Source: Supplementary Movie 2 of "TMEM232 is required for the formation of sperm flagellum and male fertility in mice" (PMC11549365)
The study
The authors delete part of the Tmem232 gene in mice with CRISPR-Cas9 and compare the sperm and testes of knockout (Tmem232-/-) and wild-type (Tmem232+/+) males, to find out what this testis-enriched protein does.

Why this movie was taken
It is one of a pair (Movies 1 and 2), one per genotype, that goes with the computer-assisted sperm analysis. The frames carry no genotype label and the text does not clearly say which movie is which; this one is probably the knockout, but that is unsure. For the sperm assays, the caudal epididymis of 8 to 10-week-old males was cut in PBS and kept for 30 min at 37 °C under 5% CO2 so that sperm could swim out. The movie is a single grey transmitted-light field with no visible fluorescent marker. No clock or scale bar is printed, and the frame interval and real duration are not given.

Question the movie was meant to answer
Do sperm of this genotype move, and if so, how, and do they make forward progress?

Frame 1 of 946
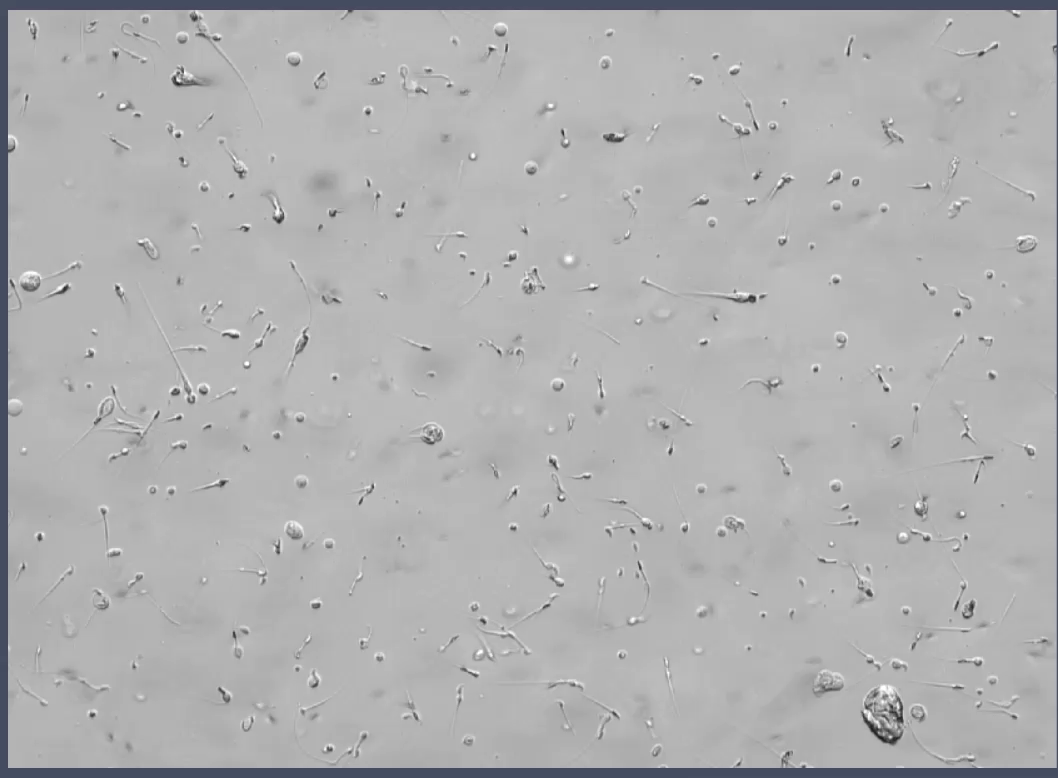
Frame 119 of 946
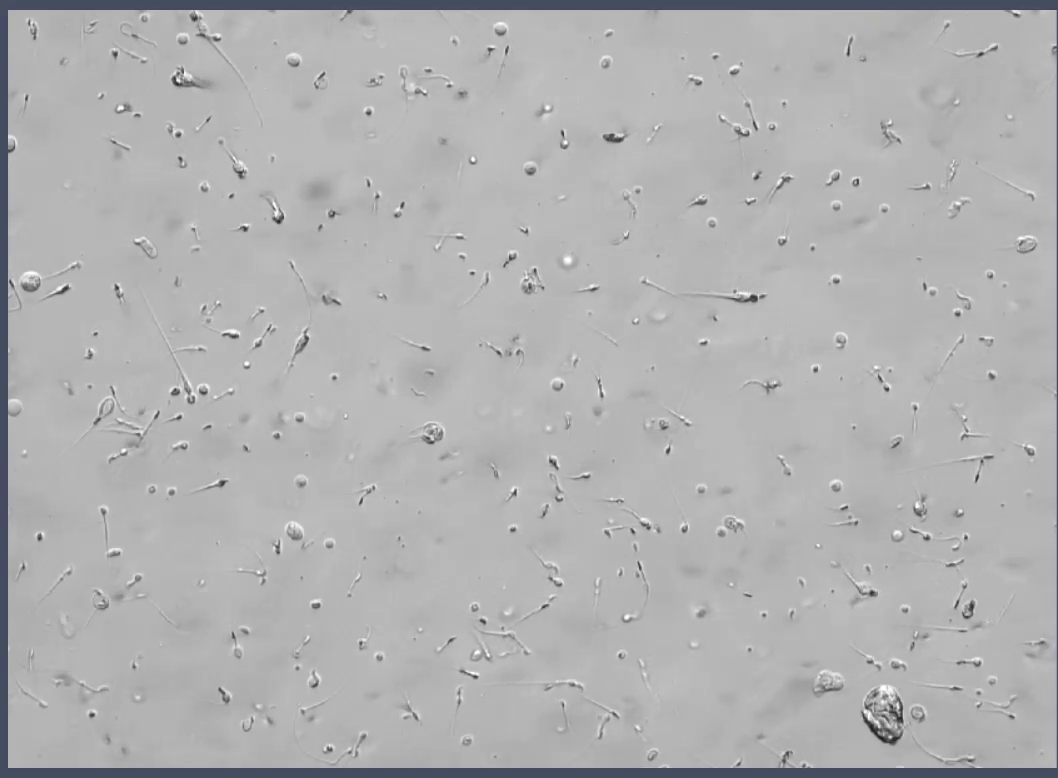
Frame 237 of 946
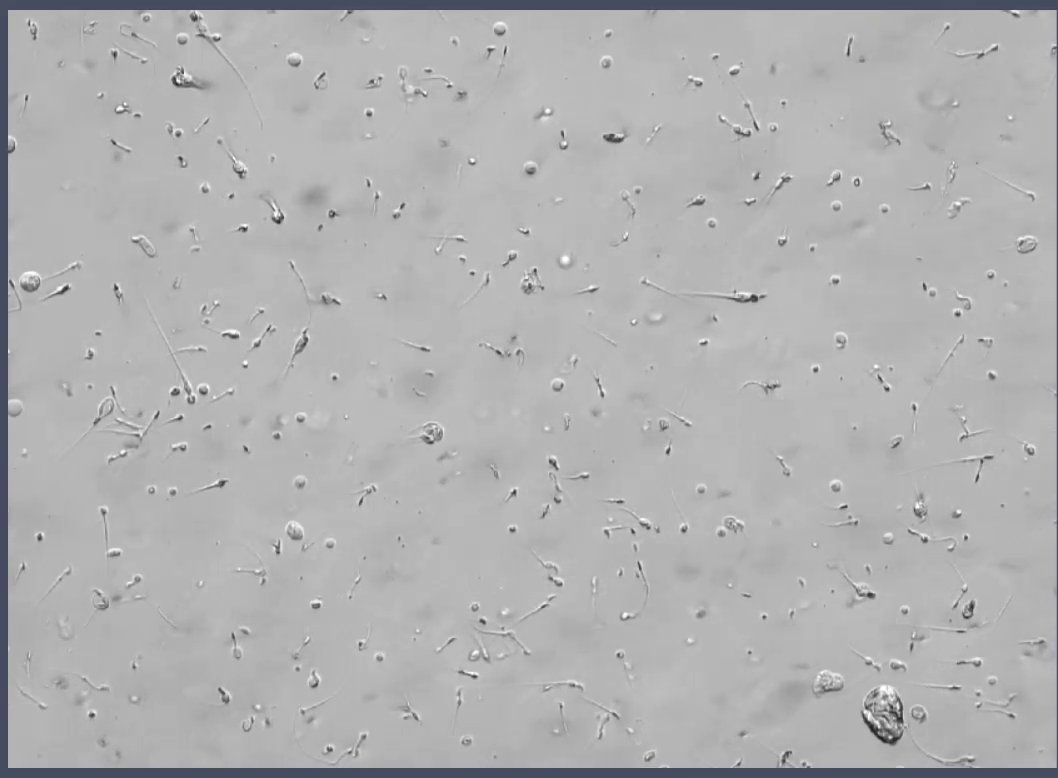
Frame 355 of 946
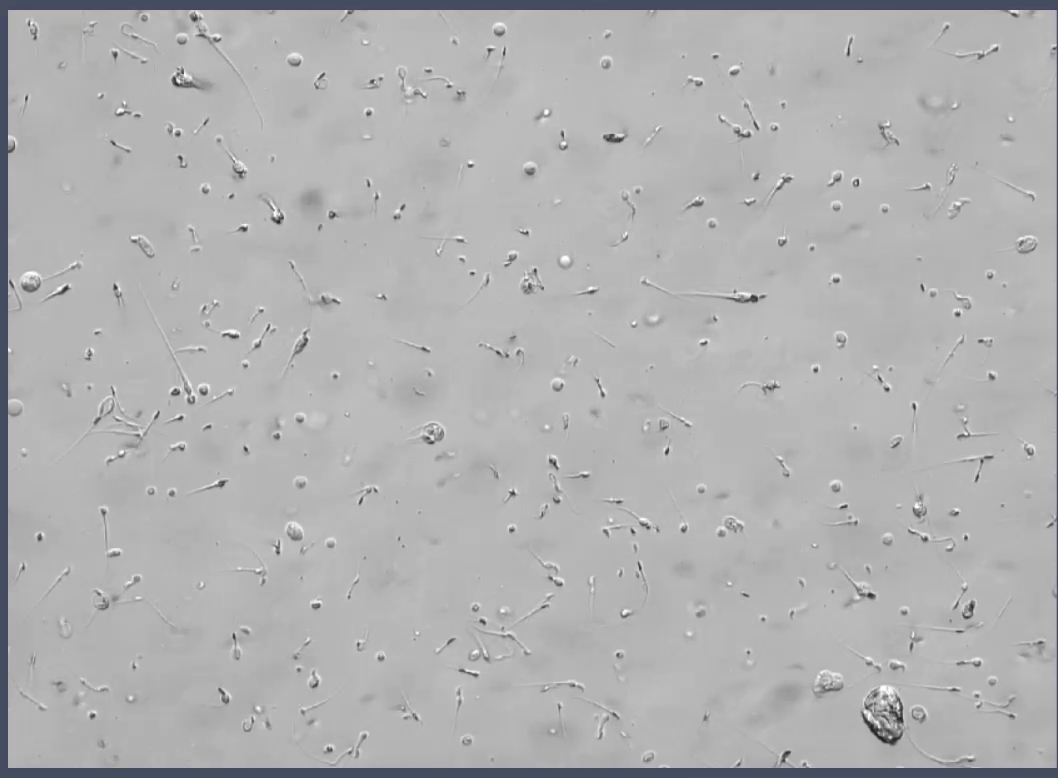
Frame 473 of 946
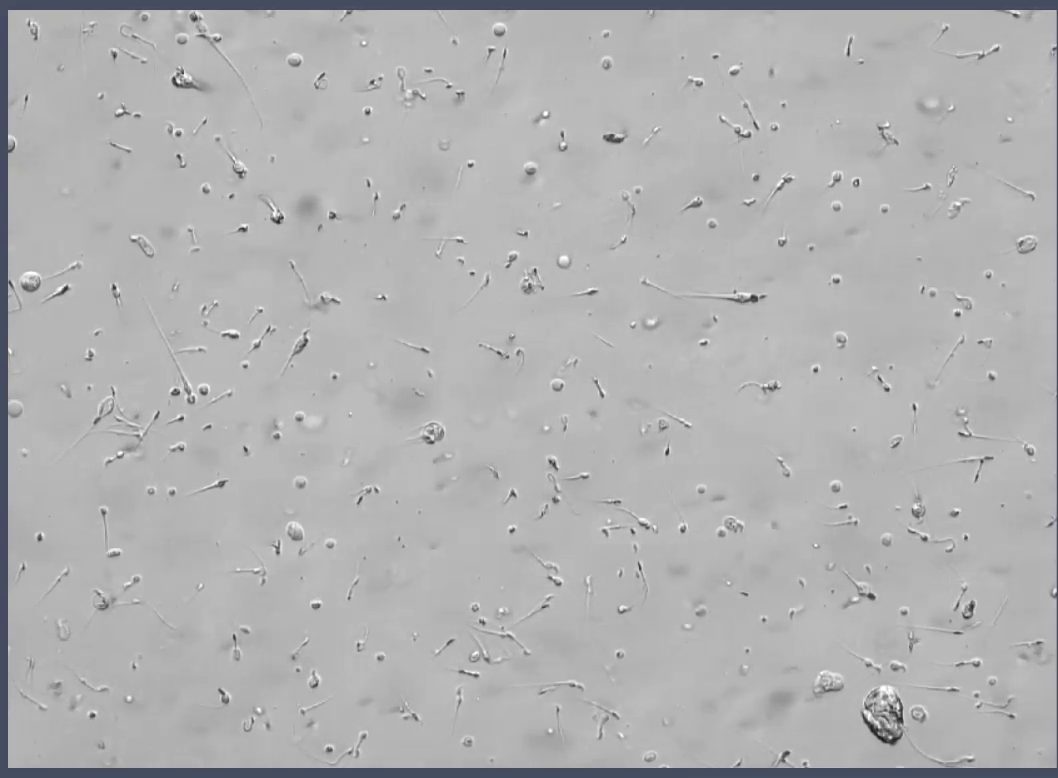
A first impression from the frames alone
Rare sperm swim steadily and progressively in an almost wholly immotile population. The frames show two long head-first runs at near-even pace among hundreds of settled cells and bodies. By inference, if this is the knockout, loss of TMEM232 does not disable every axoneme. The flagellum may assemble with a low chance of success, or few cells may escape a later failure such as ATP shortage, retained cytoplasm or death. An earlier knockout report, cited in the notes, found no progressive cells. The genotype here is unconfirmed.

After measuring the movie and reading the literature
A rare swimmer among still mutant sperm
In a film of sperm that nearly all lie still, very probably from males lacking TMEM232, a sperm beats its tail and swims along a wide arc (its two passes are probably one cell leaving and coming back), and the paper's matching film of sperm it calls immobile also contains one swimmer.

First, what could not be tested: the genotype of the swimmers, and why they swim. The movie carries no genotype label and no marker of axoneme, energy or viability.

What is seen: nearly every sperm in the field lies still, and a sperm swims through it twice. The two passes are head first, with a tail beating behind, at 1.06 and 1.14 px per frame. Neighbours do not travel along, so this is not drift. At least 81 elongated bodies lie settled around. 

The first reader counted two swimmers. I think one is more likely, about 70%. Both passes fit one circle of radius 233 px to 6.6 px, with similar angular speeds, sideways swing and body length, and the first predicts the return of the second within 11 degrees. Against this, the circle of the second pass alone misses the first by 57 px, and the hidden arc needs 1.26 px per frame, just above the fastest stretch seen, 1.25. Pieces of a single pass predict each other as badly, so the circle test is suggestive only. 'Progressive' holds along the path, which is an arc. Circling near a surface is ordinary for sperm (established knowledge).

Genotype by inference: Table S1 gives 80% motile in wild type, 79% in heterozygotes, 0.00% in knockout, while Movies 1 and 3 teem and Movies 2 and 4 are nearly still. Movie 4, whose knockout sperm are said to have 'remained immobile', holds one sperm that crosses the field between about frames 165 and 437, among at least 182 settled bodies. So swimmers are present in 2 of 2 near-still movies; how many males these represent is unknown.

The paper half reports it: 'almost no motile or progressive sperm' in the text, zero in the table. The nearest paper, an independent Tmem232 knockout, had 7.667% motile and no progressive sperm. What remains new is forward swimming by two or three cells. Loss of doublet 4, which the paper stresses, leaves motile percentages normal in Cfap97d1 knockouts, so it need not paralyse a sperm; whether it does here is untested.

A null sperm built well enough to swim is my best reading (55%). Wild-type sperm carried over during handling (30%) is not excluded. Whether the still sperm twitch weakly is also open, because my detector missed beating in the positive control.

Decisive tests: many fields from several genotyped males with separate tools, and single swimmers genotyped and sectioned beside still cells. Interest is modest: the authors' own movies do not match a literal 0.00%, and the two swimmers may be one.

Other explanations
1. Wild-type sperm carried over during handling, about 30%. FOR: swimmers are few, beat and travel normally by eye, no genotype mark. AGAINST: would be needed in both preparations. Not excluded; no test available. 
2. Movie is wild type or heterozygous, badly handled, about 3%. AGAINST: Movie 1/3 contrast and Table S1. 
3. Stillness mainly from death or handling, not genotype, about 12%. FOR: PBS, debris, no viability stain. AGAINST: Movies 1 and 3 are active; Movie 4 is also still. 
4. Drift or encoding jump, under 1%. 
Separate question, one cell or two in Movie 2: one circling cell about 70%, two cells about 30%; measurements on both sides are in observation_details.

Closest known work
Nearest: PMC10296807 (opened, passages), an independent Tmem232 knockout, same PBS 30 min swim-out: 7.667% motile against 82.33%; no progressive sperm. Same: some sperm still move. Left as new: sustained forward swimming along an arc by 1-2 cells (Movie 2) and 1 cell (Movie 4). 
PMC7444823 (opened, passages): Cfap97d1 knockout often loses doublet 4, heterogeneous between cells, yet motile and progressive percentages unchanged. Same: variable axonemes, same doublet. Differs: most sperm swim. 
PMC2894780 (search result only, not opened): Odf2 chimaeras, mosaic, tail defects. 
PMC11549365: source, opened.

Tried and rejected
Two centroid trackers jumped onto settled cells; replaced by guided tracking checked on crops. The Movie 4 track was invalid after about frame 400 (locked on settled bodies): crops show the swimmer already gone by frame 437; its 2.34 px/frame, 51-frame period and late positions are not used. The automatic tracker broke tracks in crowded Movies 1 and 3 and missed the visible Movie 4 swimmer, so no speed comparison between genotypes. Field spectra shaped by the filter, not used. Rhythm detector failed its positive control. A cell turning about its head in Movie 4 may beat weakly or drift; not counted. My earlier wording 'null acts all-or-none' dropped: partial beating in still cells was not measurable. Frame rates and magnification unknown.

